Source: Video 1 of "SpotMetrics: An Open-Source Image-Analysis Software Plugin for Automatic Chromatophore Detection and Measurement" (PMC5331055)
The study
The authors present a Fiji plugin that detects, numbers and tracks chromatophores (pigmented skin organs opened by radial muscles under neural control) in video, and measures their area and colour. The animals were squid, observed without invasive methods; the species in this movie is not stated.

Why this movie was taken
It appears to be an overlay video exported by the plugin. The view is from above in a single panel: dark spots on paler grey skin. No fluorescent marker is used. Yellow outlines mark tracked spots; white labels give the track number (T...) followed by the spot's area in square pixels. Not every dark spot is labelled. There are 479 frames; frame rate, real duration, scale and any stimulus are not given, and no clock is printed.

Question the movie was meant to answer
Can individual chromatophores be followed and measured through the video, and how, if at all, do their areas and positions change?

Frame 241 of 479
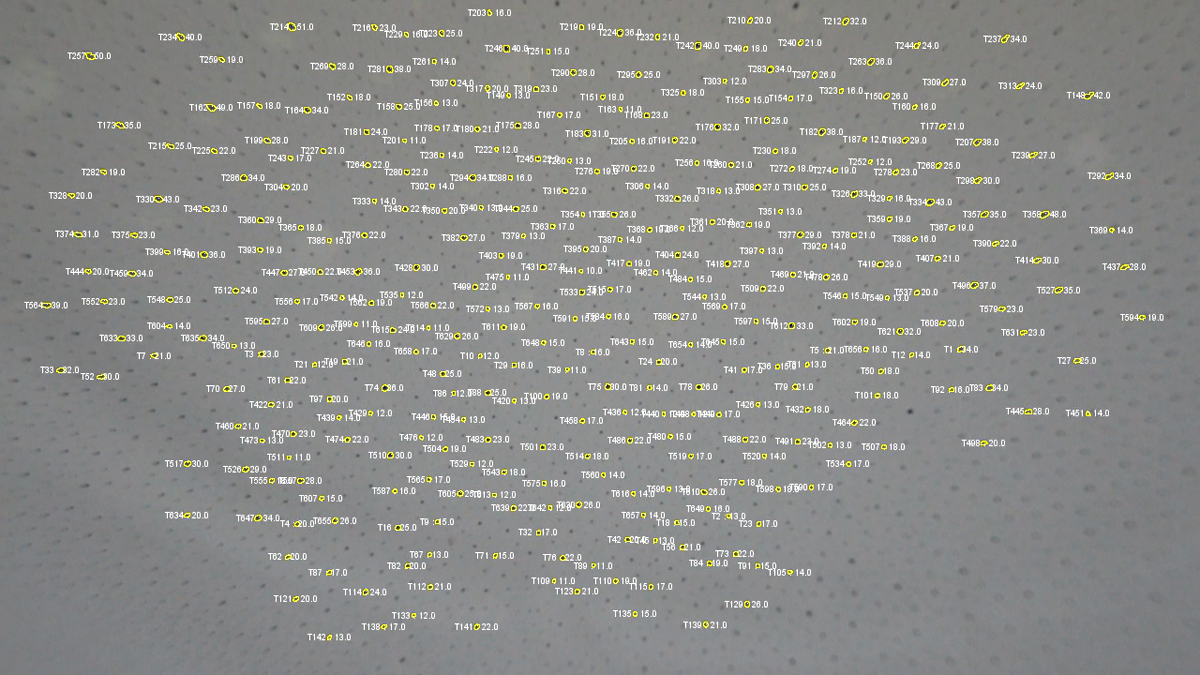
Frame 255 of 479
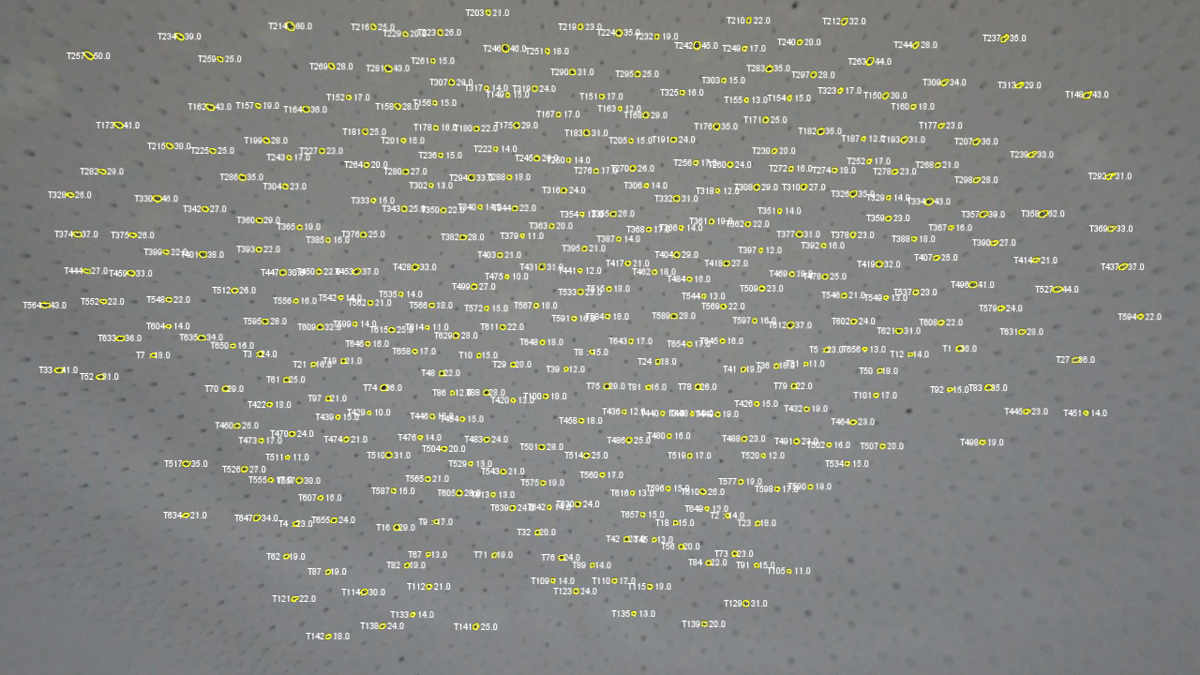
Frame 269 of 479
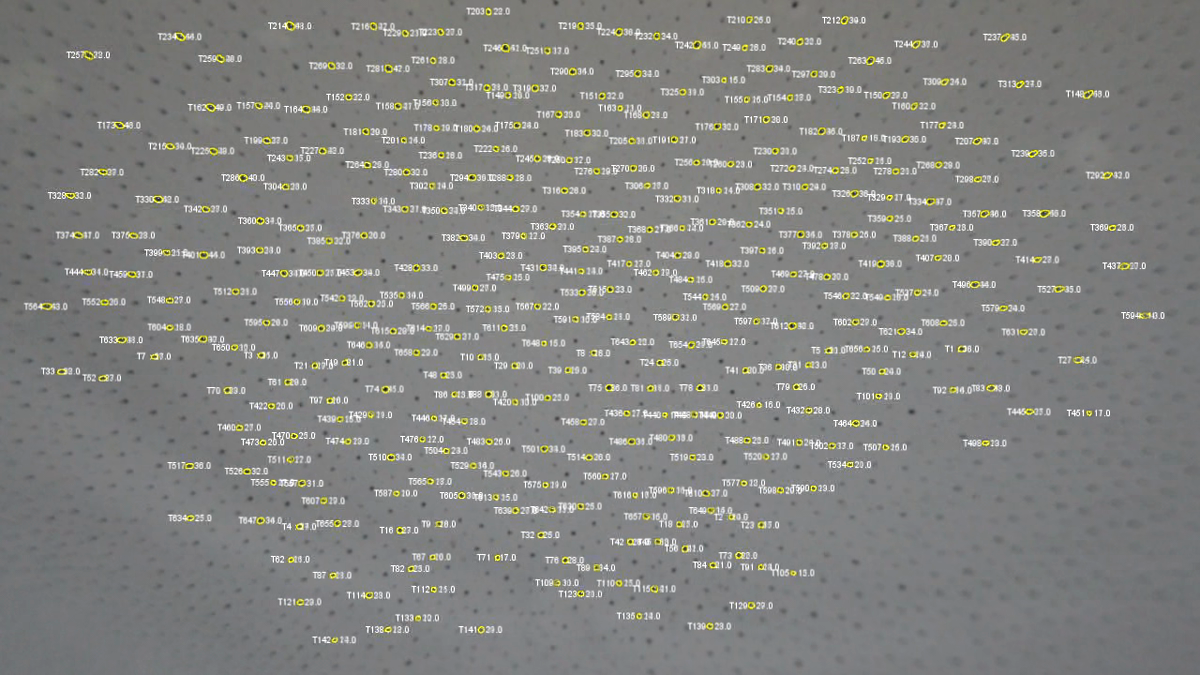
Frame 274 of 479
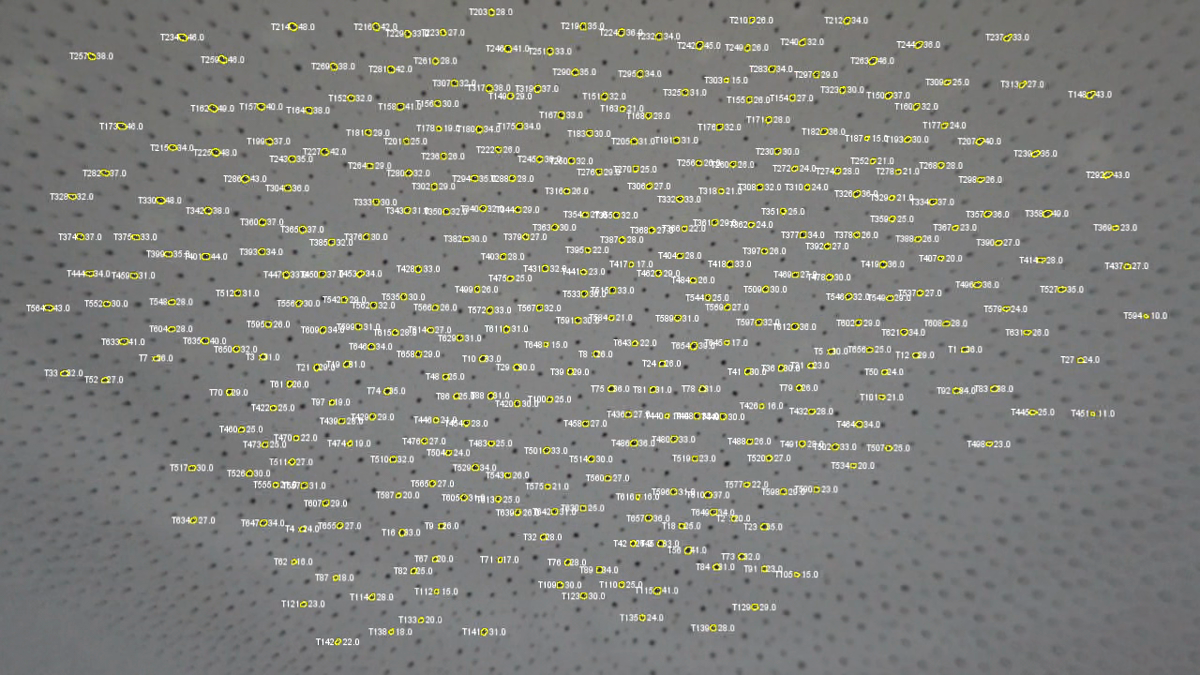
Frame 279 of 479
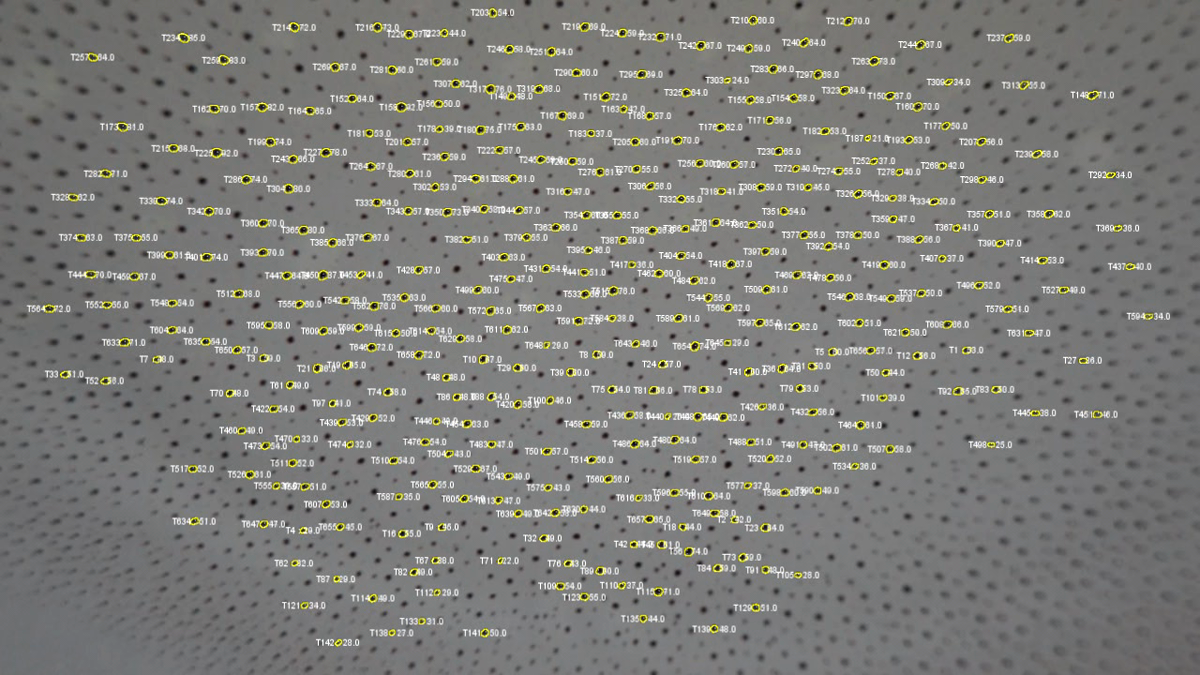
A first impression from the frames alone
Size order reverses: some of the smallest resting chromatophores become the largest at the peak, suggesting two gain classes side by side. Seen: T12 (about 12-14), T549 (about 13), T656 (about 13-16) and T92 (about 14-16 square pixels at rest) reach about 105, 106, 99 and 114 at frame 296, a rise of roughly seven- to eightfold. Neighbours that are larger and darker at rest gain only about twofold: T1 about 33 to 78, T83 about 35 to 83, T621 about 32 to 63, T496 about 37 to 68. At frame 274 the small ones already lead (T12 29, T549 29, T656 about 25) while T621 (34) and T1 (36) have hardly moved. The notes report that resting area hardly predicts peak area; here the order is inverted among close neighbours. Inference: a high-gain, early class and a low-gain class may be intermixed, through different pigment type, age, sac stiffness, muscle number or motor units. Alternatively, resting area may be set by detection blur, which exaggerates fold change in small spots, although blur cannot easily make them larger in absolute area at the peak.

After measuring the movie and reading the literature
Some small squid spots outgrow bigger neighbours
In one darkening of one squid skin patch, some of the smallest labelled pigment spots grew larger than bigger neighbours, but over all 352 labelled spots the size order was scrambled rather than reversed, and in unlabelled spots it was mostly kept; redder spots tended to grow more, for a reason not tested.

A squid chromatophore is a pigment sac pulled open by muscles. In this clip one skin patch darkens between about frames 265 and 296, then recovers. This is one event, with no second event, no independent pigment identification and no raw images, so cause cannot be tested.

The first reader saw some of the smallest resting spots become the largest. For the five named organs I re-read, this is right: T12, T656 and T92 go from 14-16 to 99-114 square pixels, T1 and T83 from 34 to 78-83. Across all 352 labelled organs the order is not reversed but scrambled: resting and peak area are uncorrelated (rho 0.07) although resting area is reproducible (0.90). Small labelled organs do start earlier, gaining 17 square pixels by frame 274 against 3.6 for the largest, but half-rise differs by only about three frames.

Unlabelled organs, measured without overlays, tell a different story. Darkness at rest predicts darkness at the peak (rho 0.84, n=466). Under one rule, 223 of 504 labelled neighbour pairs swap order but only 25 of 158 unlabelled pairs visible at rest. Restricting unlabelled organs to the labelled size range does not reproduce the scrambling (17 of 114). A size floor is therefore not enough. The plugin recomputes its threshold on every frame, and this or another form of selection may still be responsible.

Growth also goes with colour. The least red third of labelled organs expands 2.8-fold, the reddest 5.4-fold. Unlabelled organs agree, weakly: 8.2 against 10.5, with a redness-to-fold correlation of 0.42 overall and 0.33 against neighbours. But stretching reddens any pigment, so colour and growth are partly circular. In central unlabelled organs redness is unrelated to resting size (-0.02), and in labelled organs colour adds nothing to early start once fold is controlled. Two separate gain classes are not demonstrated: absolute gain shows one peak, and log fold loses its two peaks after local correction.

The best reading is a pigment-linked difference in proportional growth, enlarged in the labelled set by how that set was measured or chosen. That is inferred. The source paper quotes three pigment types of different size in one squid. The nearest study opened, by the same author, measures baseline and peak areas but only by body region in the passages read. The paper's figures do not compare organs. The finding is modest and needs the raw video and repeated events.

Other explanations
1. Plugin thresholding and measurement of tracked organs (about 35% as main cause of the scrambled order; probably a contributor). FOR: the threshold is recomputed each frame, and the strong scrambling occurs only in the plugin's own outlines: 223/504 inversions against 25/158 in overlay-free organs. AGAINST: it does not obviously produce the colour relation in overlay-free organs. Raw images are needed to decide.
2. Selection by size. The menus show a minimum particle size (10 px2 in Figures 6-8, 1 px2 in Figure 5, the one naming the fin clip), and tracks can be deleted. Tested: applying a 12 px2 floor and the tracked peak range to untracked organs leaves 17 of 114 inverted and rho 0.54. So a size floor alone does not explain it; selection by pigment or by hand remains possible.
3. Continuous variation in pigment content, sac stiffness or drive, with redness only optical thinning (about 35%, overlaps with 1). FOR: gain is continuous; no separate classes locally. AGAINST: at equal core darkness large-rest organs are less red (about -0.6; -0.31 centrally).
4. Blur (about 10%). Same result centrally and locally in tracked organs.
5. Motor units or recruitment order: not testable with one event.
6. Noise: rejected; rest reproducible 0.90, peak 0.89.

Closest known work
Nearest: PMC8250766 (passages opened), same first author, D. pealeii, baseline vs peak area of 4,065 organs after a flash; averages by body region (fin +116%) and suggests chromatophore type may explain regional differences. Same measurement; left as new here is only the organ-by-organ relation of resting size and redness to growth, in one event. I saw no such test in the passages read.
PMC5331055 (opened): source; quotes the pigment size order.
PMC13345625 (passages): Euprymna and Sepia; colour classes linked to age, inactive younger organs among active ones, motor neurons innervating same-colour organs. Similar idea of intermixed classes; no rest-to-peak order.
PMC6397165 (passages): D. pealeii intermixed brown, red and yellow organs, up to 15-fold areal expansion; no per-organ gain comparison.
PMC3069962 (passages): single black chromatophores in Sepioteuthis; oscillations. PMC12303566 (passages): tracking pipeline with colour classes. PMC4528594 (passages): artificial skin, unrelated.
Older work on pigment-dependent size or threshold was not found in the open collection and not read.

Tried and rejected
Complete reversal of order: rejected (correlation zero). Two separate gain classes: not supported after local subtraction, although two Gaussians beat one by likelihood for log fold, local log fold and gain. Size floor as the sole cause: tested and insufficient. Colour as an independent cause of early start in tracked organs: vanishes when fold is controlled. Integrated hue in all untracked organs: nearly nothing; the colour relation was found after moving to strongly expanded organs and core colour, so several attempts preceded it; cut-offs 20-50 agree. Filled-outline areas failed where labels cut rings. A check gave no output, rerun as; a check had a syntax error, rerun as a check.

